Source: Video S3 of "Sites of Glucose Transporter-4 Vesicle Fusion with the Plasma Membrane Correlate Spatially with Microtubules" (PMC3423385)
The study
The authors use live TIRF microscopy of cultured mouse 3T3-L1 adipocytes (fat cells) to examine how microtubules are arranged and move near the cell surface, and how this relates to the trafficking of vesicles carrying the glucose transporter GLUT4 when insulin is given.

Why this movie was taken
It is part of the basic description of microtubules at the coverslip-attached surface around insulin addition. An adipocyte expressing 3xGFP-EMTB (the microtubule-binding domain of ensconsin fused to three GFPs, which labels microtubules; shown in white on black) was serum-starved and then given 100 nM insulin at t = 0. TIRF lights only a thin layer next to the coverslip, so a microtubule is visible only where it lies close to that surface. Single panel, one frame per 10 s. The printed clock (min:sec, relative to insulin addition) runs from -05:10 to 29:50. Scale bar 20 µm.

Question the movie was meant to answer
Do the microtubules visible near the attached cell surface differ before and after insulin and, if so, how, when and where?

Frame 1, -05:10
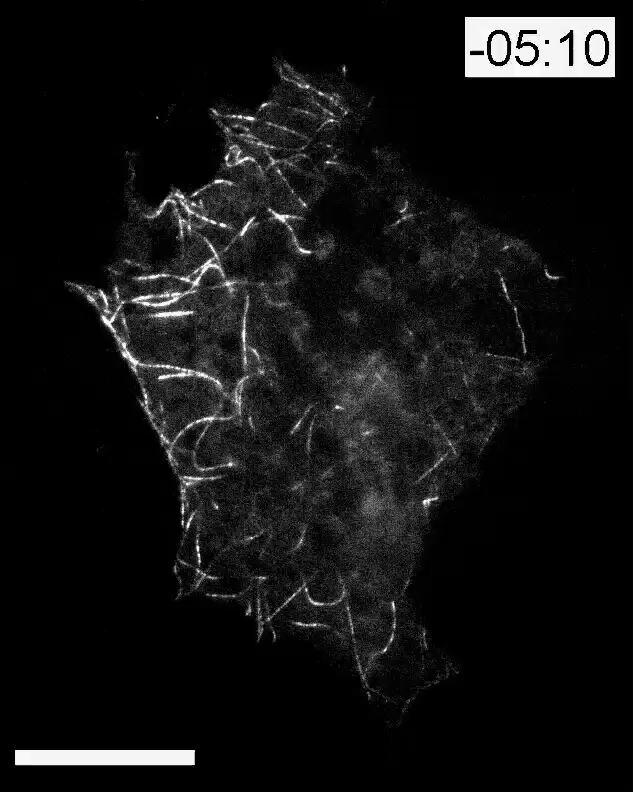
In this adipocyte, microtubules grow and shrink from their ends and serve as tracks on which kinesin and dynein carry cargo, including GLUT4 vesicles, between the cell interior and the cortex. In fat cells generally, starvation keeps most GLUT4 inside; insulin, through PI3K and Akt, drives these vesicles to dock and fuse with the plasma membrane. The experiment asks whether insulin also changes the microtubules just above the attached membrane. EMTB binds along the whole microtubule lattice, so a filament brightens, fades or vanishes as it approaches or leaves the surface, as well as when it grows or depolymerizes.

Five minutes before insulin, the starved cell holds a sparse, uneven set of microtubules at its base. They concentrate along one long edge, where several run together beside the membrane and others curve inward, and in the narrow lobe next to it. The middle and the opposite side have only short, isolated segments over a diffuse haze, probably unbound reporter and out-of-focus microtubules. Many segments stop abruptly; these may be true ends or places where a filament rises into the cytoplasm, perhaps over lipid droplets or organelles. A still frame cannot show how dynamic they are, so this is the baseline pattern.

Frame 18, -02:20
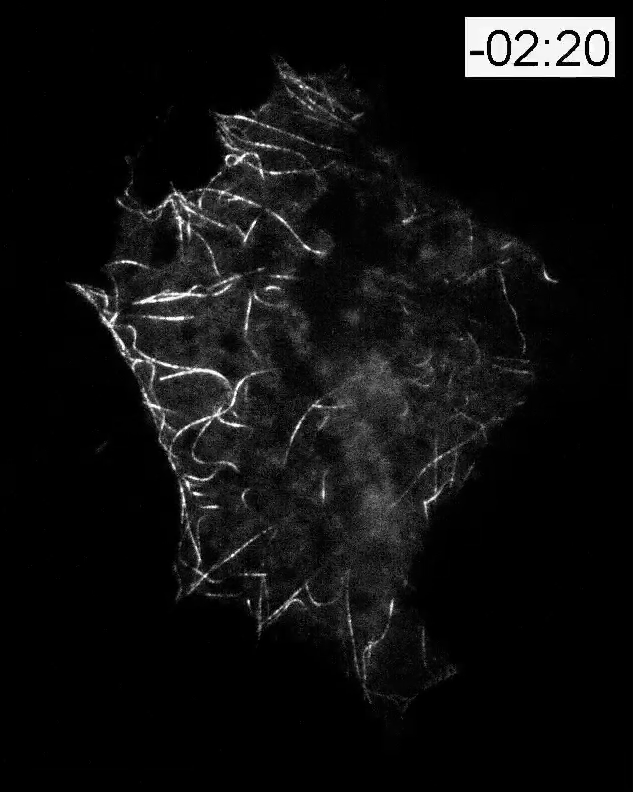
Before insulin, the starved cell already remodels its basal microtubules continuously, while their overall layout holds. The filaments along the long edge and several that curve inward from it persist for nearly three minutes, as does a small loop near the concave margin. These are probably stabilized or tethered near the membrane.

Others change within tens of seconds. A short interior segment becomes part of a long arch by about -03:20, a diagonal filament appears and is lost, and short pieces near the centre give way to a longer curved one. The sparse opposite side gains a few thin filaments near its margin. Growth or settling toward the membrane could explain these gains. One straight filament loses signal partway along its length, which fits local lifting or breakage better than simple shrinkage from an end. Bends and hooks that change shape suggest motor forces or growth against obstacles. Any insulin effect must exceed this ongoing turnover.

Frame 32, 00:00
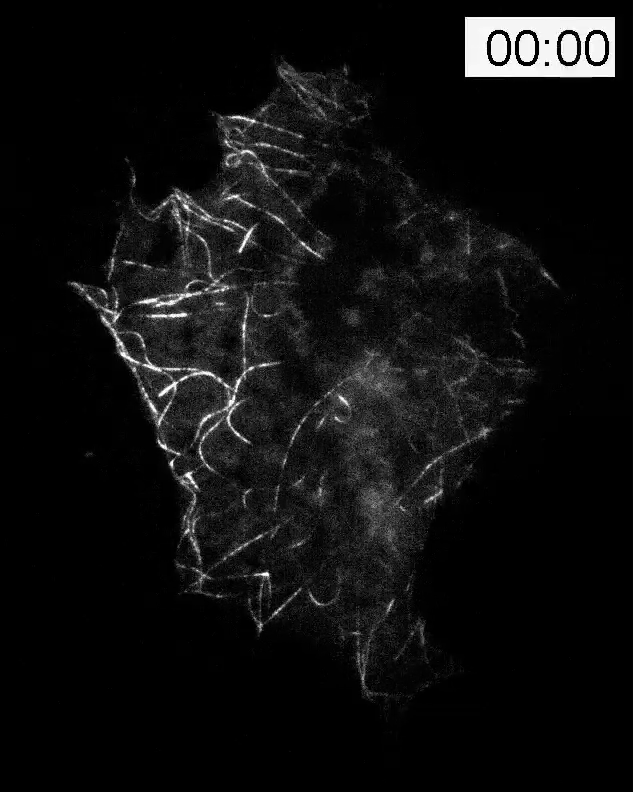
At the moment insulin is added, the cell is still in its starved state: it bends, lifts and replaces basal microtubules while the dense array along the long edge stays in place. This frame is the end of the baseline, with no response to expect yet.

Just inside that edge, a nearly straight microtubule buckles into a sharp hump by -01:30, then becomes a smoother arch over the next 20 to 40 s. Such buckling suggests compression, probably from motors or from growth against an obstacle. The long central arch shrinks to disconnected pieces by -01:30, yet is visible along much of its former path 20 s later. Lifting and resettling explain this more easily than disassembly and regrowth along the same track. A small hook beside it, seen by -00:20, persists to time zero.

On the sparse opposite side, curled segments give way to faint, straighter ones, but that region remains poor in surface-adjacent microtubules.

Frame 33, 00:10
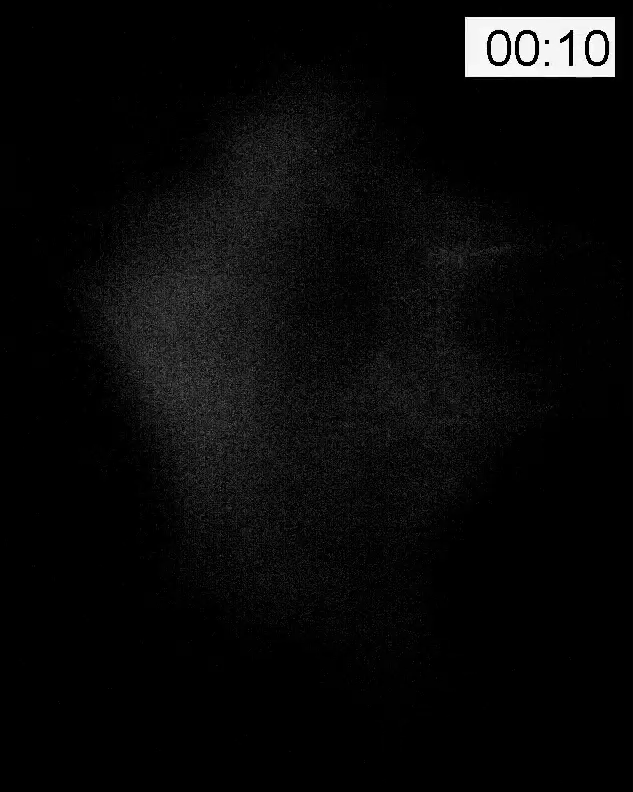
The microtubules probably did not change much in these 10 seconds. Every filament disappears at once, including the long-lived array along the dense edge, and leaves only a dim haze in the cell's general outline, still brightest on the side that was microtubule-rich. This looks like focus lost as insulin was added, so the frame cannot show an insulin response.

The speed also argues against real disassembly. In other mammalian cells, microtubules typically shorten by only a few micrometres in 10 s, so long filaments should leave remnants. Lifting of the whole network off the membrane would be faster, but it would hardly blur the cell margin as well.

Insulin receptors can begin signalling within seconds of binding the hormone, while GLUT4 typically takes minutes to accumulate at the surface. Any early microtubule change is hidden here; the test is whether the same filaments reappear once focus returns.

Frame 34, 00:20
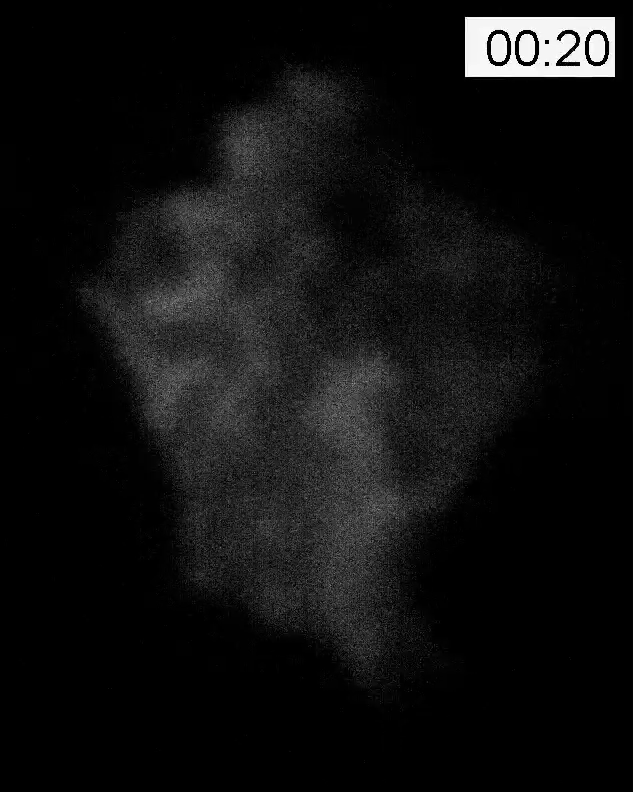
The adipocyte is still attached and keeps its general outline, but no single microtubule can be resolved, so its response 20 s into insulin remains unreadable. The margin is better defined and the even haze has broken into broad patches, as expected if focus is partly returning.

EMTB signal is again strong beside the formerly dense edge and in the narrow lobe, which suggests that the network there survived. This supports the earlier view that the filaments were blurred rather than disassembled. A broad band also runs from the centre toward the tapered end, where the baseline showed only scattered segments near the membrane. It could be blurred basal filaments or light from microtubules deeper in the cytoplasm; the darker gaps may be organelles or lipid droplets that exclude the reporter. With focus still shifting, this band is not evidence that insulin has brought microtubules to the surface.

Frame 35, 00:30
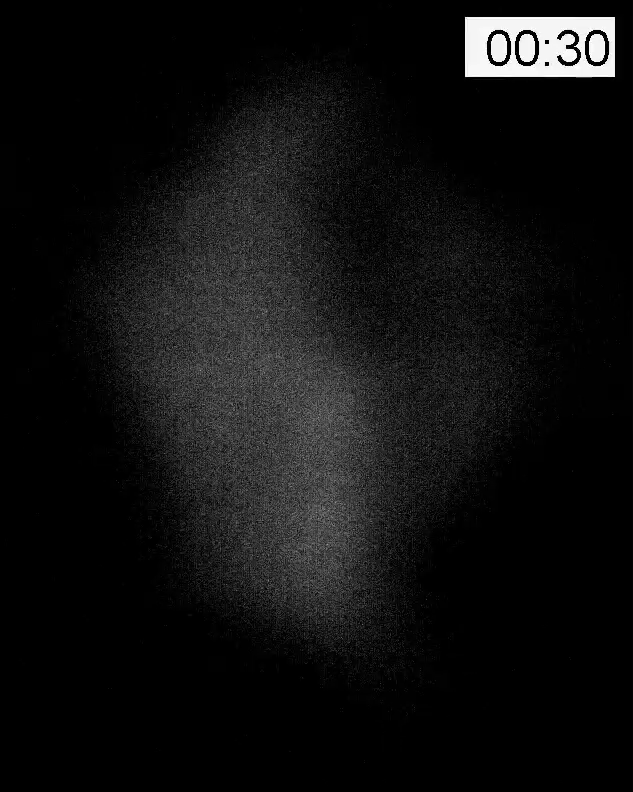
The adipocyte's microtubules remain unreadable 30 s into insulin, and nothing here shows that they responded. The patches of EMTB signal near the formerly dense edge and in the narrow lobe have merged into a smooth haze, while the cell margin has softened too. Disassembly would not blur the margin, so focus has probably slipped again; the partial recovery noted at 00:20 was brief at best.

The broad band from the centre toward the tapered end survives this extra blur, beside a persistently darker region. That favours a large, probably deeper pool of reporter and microtubules in the cytoplasm over a few filaments at the membrane. The darker region may hold lipid droplets or another organelle that excludes the reporter, though uneven illumination could contribute.

Insulin signalling may already be under way, but any early effect on basal microtubules is hidden.

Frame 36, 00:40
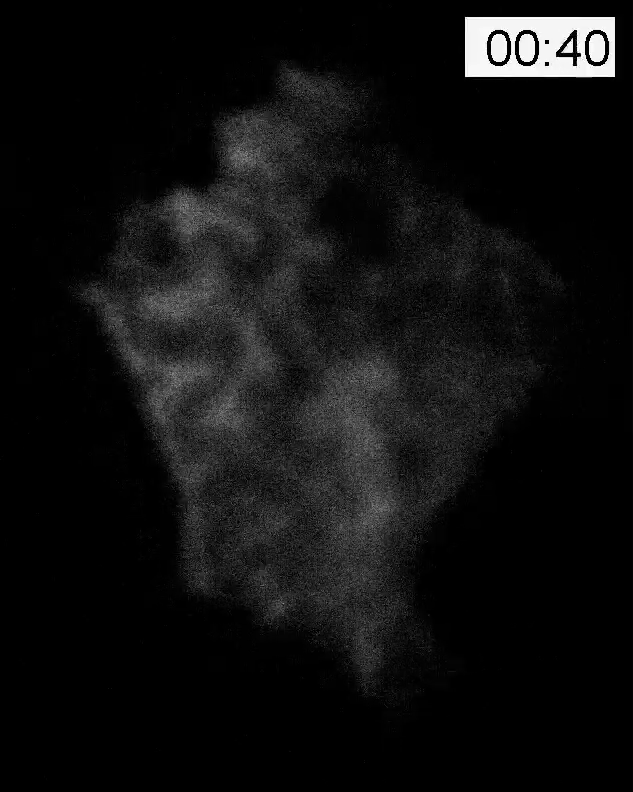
The adipocyte's microtubule network has probably come through the blurred interval largely intact. EMTB signal again forms a band along the formerly dense edge, with curved bands reaching inward from it and bright patches toward the narrow lobe. Because the cell margin sharpened in the same 10 s, returning focus explains this better than microtubules regrowing or insulin drawing them to the membrane. The bands are far too wide to be single microtubules, so they may be blurred groups of filaments, and I cannot match any to a baseline filament.

The dark region has resolved into a compact gap with a clearer border. That favours a lipid droplet or organelle excluding the reporter over uneven illumination. The broad band toward the tapered end persists and stays diffuse while the edge sharpens, as a deeper cytoplasmic pool would. The opposite side remains weak, as at baseline. Any insulin effect on individual microtubules still cannot be judged.

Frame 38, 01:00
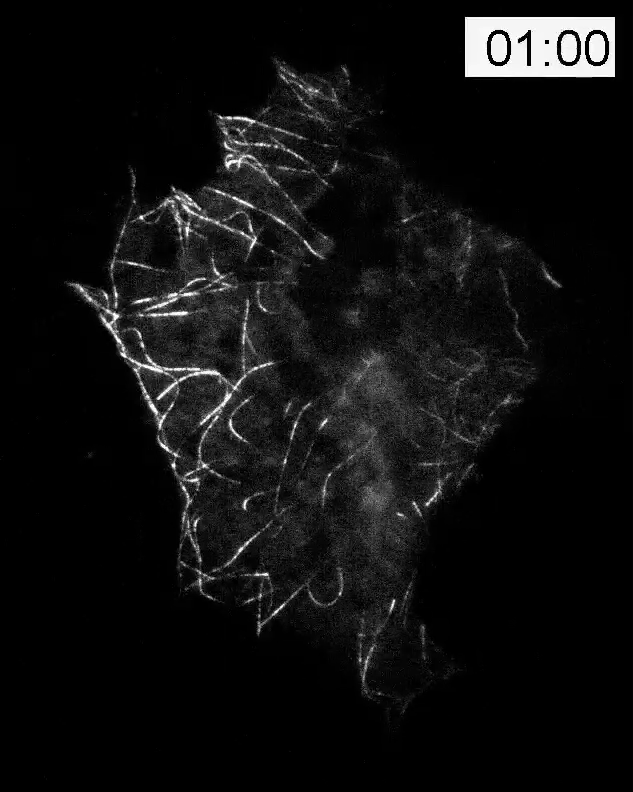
The adipocyte's microtubule network survived the first minute of insulin with its baseline layout intact. As focus returns, the blurred bands sharpen into separate filaments in the same places: the array along the long edge, the curves running inward from it, the filaments of the narrow lobe and the small loop near the concave margin. Regrowth of so many long filaments within 20 s is implausible, since mammalian microtubules typically grow only a few micrometres in that time. This confirms that the disappearance was optical.

The opposite side carries thin, faint, often curled segments near its margin and remains sparser. Any gain there is hard to separate from the turnover before insulin. The broad central band stays diffuse among sharp filaments, which supports a pool of reporter or microtubules deeper in the cytoplasm.

There is thus no large, rapid insulin effect on basal microtubules, but subtler changes during the blurred interval cannot be excluded. In fat cells generally, GLUT4 delivery is still building up at one minute, so later frames matter more.

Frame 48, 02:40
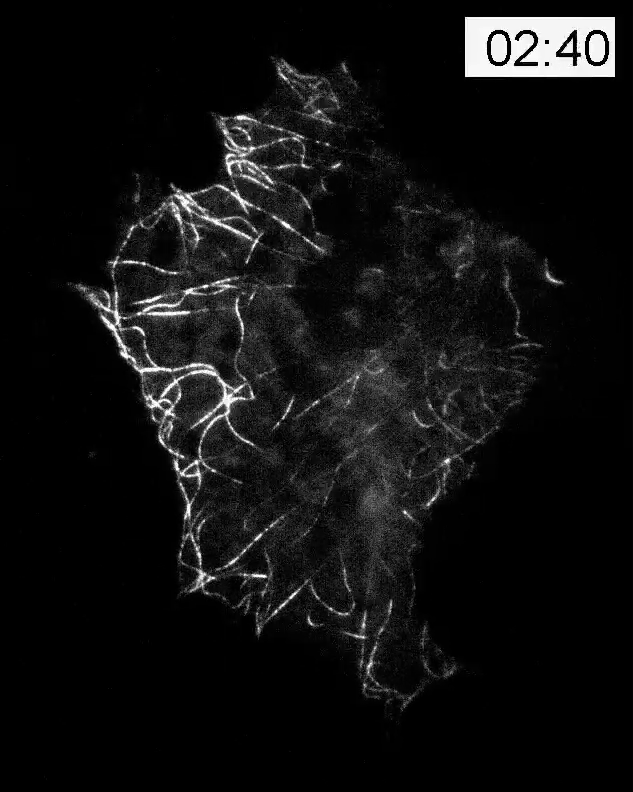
The adipocyte's basal microtubules are becoming more contorted within their old layout, as if growing or being pushed between fixed points, and more of them are now visible near the membrane. Below the straight group of filaments running inward from the long edge, a nearly straight filament has a hooked end by 01:20; by 02:10 it is visible as a longer, S-shaped curve, and by 02:40 it meets a crossing point where several others converge. Extra length under compression, from polymerization or motor sliding, would explain this, although settling of a raised segment could also lengthen it. Tight loops appear along the edge by 02:10, and the narrow lobe gains coils by 02:40.

The opposite margin and tapered end carry more short or curved filaments, while some central segments and an arch leaving the crossing point fade, so the gain is not uniform. Summed over the cell, visible microtubule length is now about 10 to 20% above the flat starved baseline, and the rise begins only after 02:00, well after focus returned. That hints at an insulin response. Hooks and curls also formed before insulin, so the contortion is weaker evidence, and without an untreated control, disturbance from the insulin addition remains possible.

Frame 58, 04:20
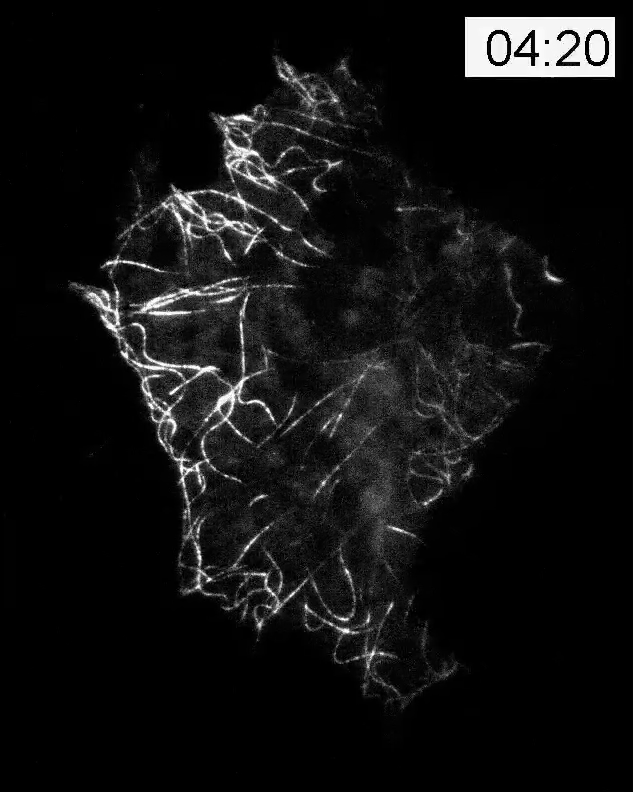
Four minutes into insulin, the adipocyte's basal microtubules keep gaining and releasing bends, and more of them now lie near the membrane at the tapered end and opposite margin. The S-shaped filament straightens between 02:40 and 03:10, its far part running past the crossing point; by 03:50 that part has curled into a hook, then a wave, while the stretch above stays nearly straight. Such quick release and re-bending fits changing motor forces or a slipping attachment better than steady growth between fixed points, so I would soften that part of my earlier reading.

Filaments in the narrow lobe become wavy and hooked from about 03:50, and those fanning from the long edge interweave. The straight group beside them persists, so the bending is local, not a cell-wide contraction. Loops collect at the opposite margin and tapered end, by growth or settling, while the middle gains only a few diagonal segments. This strengthens the case for a change after insulin, but cannot establish insulin as its cause.

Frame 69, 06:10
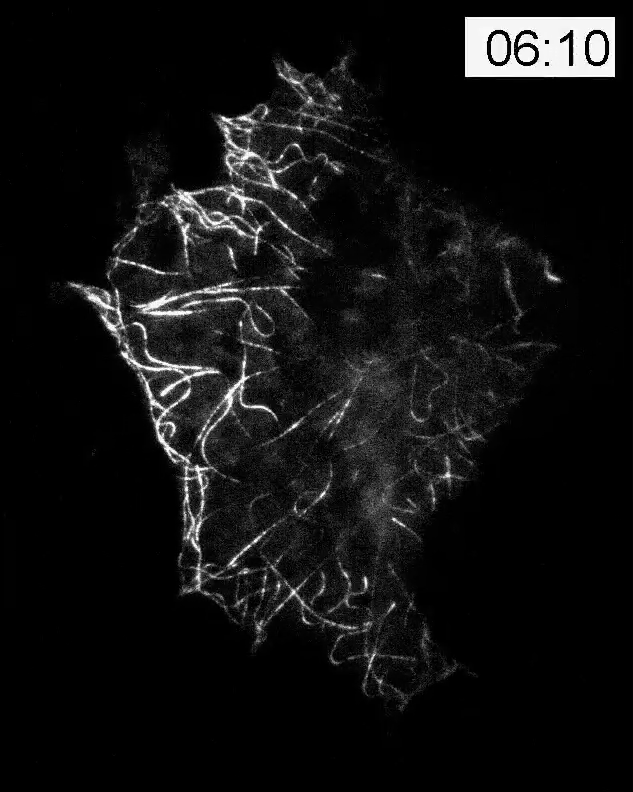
Around five to six minutes into insulin, force within the adipocyte's microtubule array is probably pushing filaments along their length and folding them. At the inner end of the straight group, a hook appears between 05:00 and 05:10, just as the S-shaped filament below loses its upper connection to the group. The hook widens into a teardrop loop by 05:50 and is still there at 06:10. A motor feeding a microtubule forward while its tip is held would make such a loop; polymerization against an obstacle could contribute. The simultaneous gap suggests breakage or local lifting, but the frames cannot separate these.

Below the crossing point, the filament straightens and bends again, while the straight group holds, so the forces act locally. Long diagonal filaments now reach inward from the lower corner, and filaments run side by side along the edge above it; visible length in this corner is more than a third above baseline. Opposite, loops give way to fainter, short segments and most of the gain noted there at 04:20 fades. Over the whole cell, visible microtubule length is about 15 to 30% above the starved level, so a net gain is building, but in some regions only.

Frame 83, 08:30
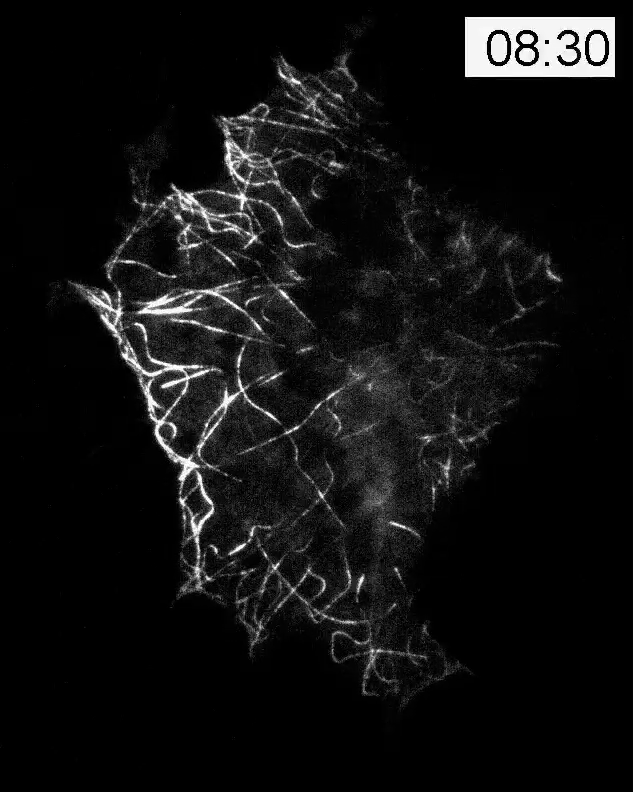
Eight minutes into insulin, the adipocyte releases some of the bends in its basal microtubules while forming others, so stored compression seems to be redistributed rather than built up steadily. The teardrop loop narrows by 06:30, opens into a hook by 07:20 and is only short curved pieces by 08:30. Beside it, the formerly straight group splays into arches reaching inward. One arch touches the upper end of the S-shaped filament around 07:40, then the two diverge; they are probably separate, sliding microtubules, which weakens my earlier suggestion of breakage there.

The S-shaped filament's hook relaxes by 07:40, and by 08:30 it meets a diagonal filament in the once sparse middle. A thin, wavy track continues toward the tapered end, by growth or settling. The diagonal, long and continuous by 07:00, has lost its outer stretch by 08:10. Along the edge near the lower corner, parallel filaments bow apart by 08:30. The opposite side stays faint, so the reorganization remains regional and cannot be assigned to insulin alone.

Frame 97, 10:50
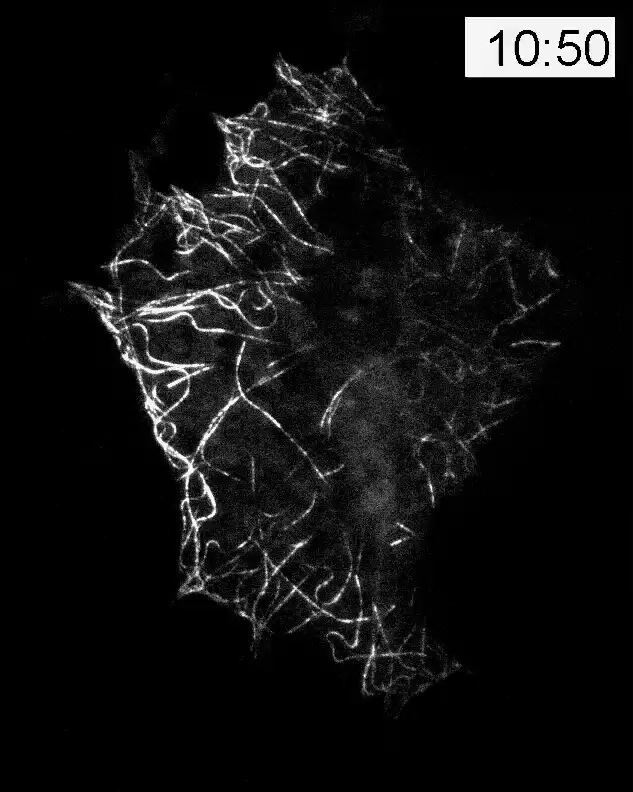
About ten minutes into insulin, the adipocyte is again folding filaments near the long edge while it clears and restores others in the middle. The arch from the straight group keeps its shape until about 09:20. By 09:40 its inner end has turned into a hook, which rounds up by 10:00 and is a tight curl at 10:50. By then the stretch behind it and a neighbouring filament have become wavy. Motors feeding microtubules inward against a held or obstructed tip would explain both changes; growth may add length.

The S-shaped filament behaves differently. The wavy track beyond its far arm coils into a loop by 09:10. At 09:20 the arm still ends some 5 µm from the crossing; 10 s later a thin, straight trace carries it about 9 µm farther, and that trace then brightens in place until 10:50. Such a jump is too fast for ordinary plus-end growth and fits a raised or neighbouring filament settling along the route. The central diagonal has largely gone by 09:20, and short curved filaments later occupy part of its place. The opposite side stays sparse, but the tapered end and lower corner keep filling, and visible microtubule length over the cell is now about 20 to 40% above the starved level.

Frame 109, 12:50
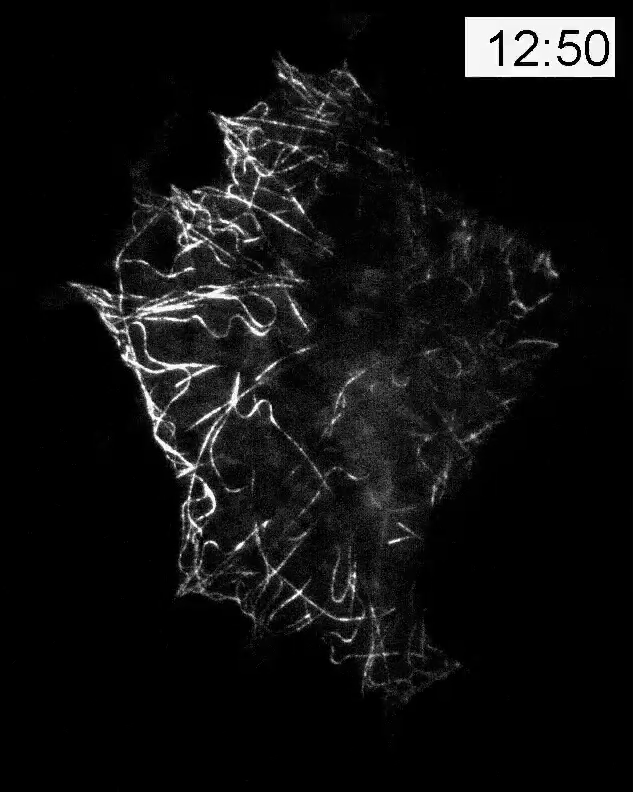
About twelve minutes into insulin, the S-shaped filament shows how this adipocyte slides and folds a microtubule that is held at a crossing. Between 10:50 and 11:00 its stretch above the crossing point shortens to a straight spur, while a sharp hump forms just below and the far arm dims. Sliding of the filament through the crossing would feed length into the hump, though breakage there is also possible. The hump then keeps roughly its shape. A faint trace of the arm spans its whole former route by 11:20 to 11:30 and then brightens, first nearer the hump and later farther out, until 12:50. A return this quick fits lifting and resettling at least as well as shrinkage and regrowth.

The curl by the straight group opens by 11:30. The filament below it, nearly straight then, bends from 12:10 and is strongly wavy by 12:50, beside a new rounded loop. A diagonal filament extends straight past the crossing point, so neighbouring microtubules experience different forces. The opposite side is back near its sparse baseline, while the long edge, lobe, lower corner and tapered end keep more visible filaments than before insulin, so the whole-cell gain is holding.

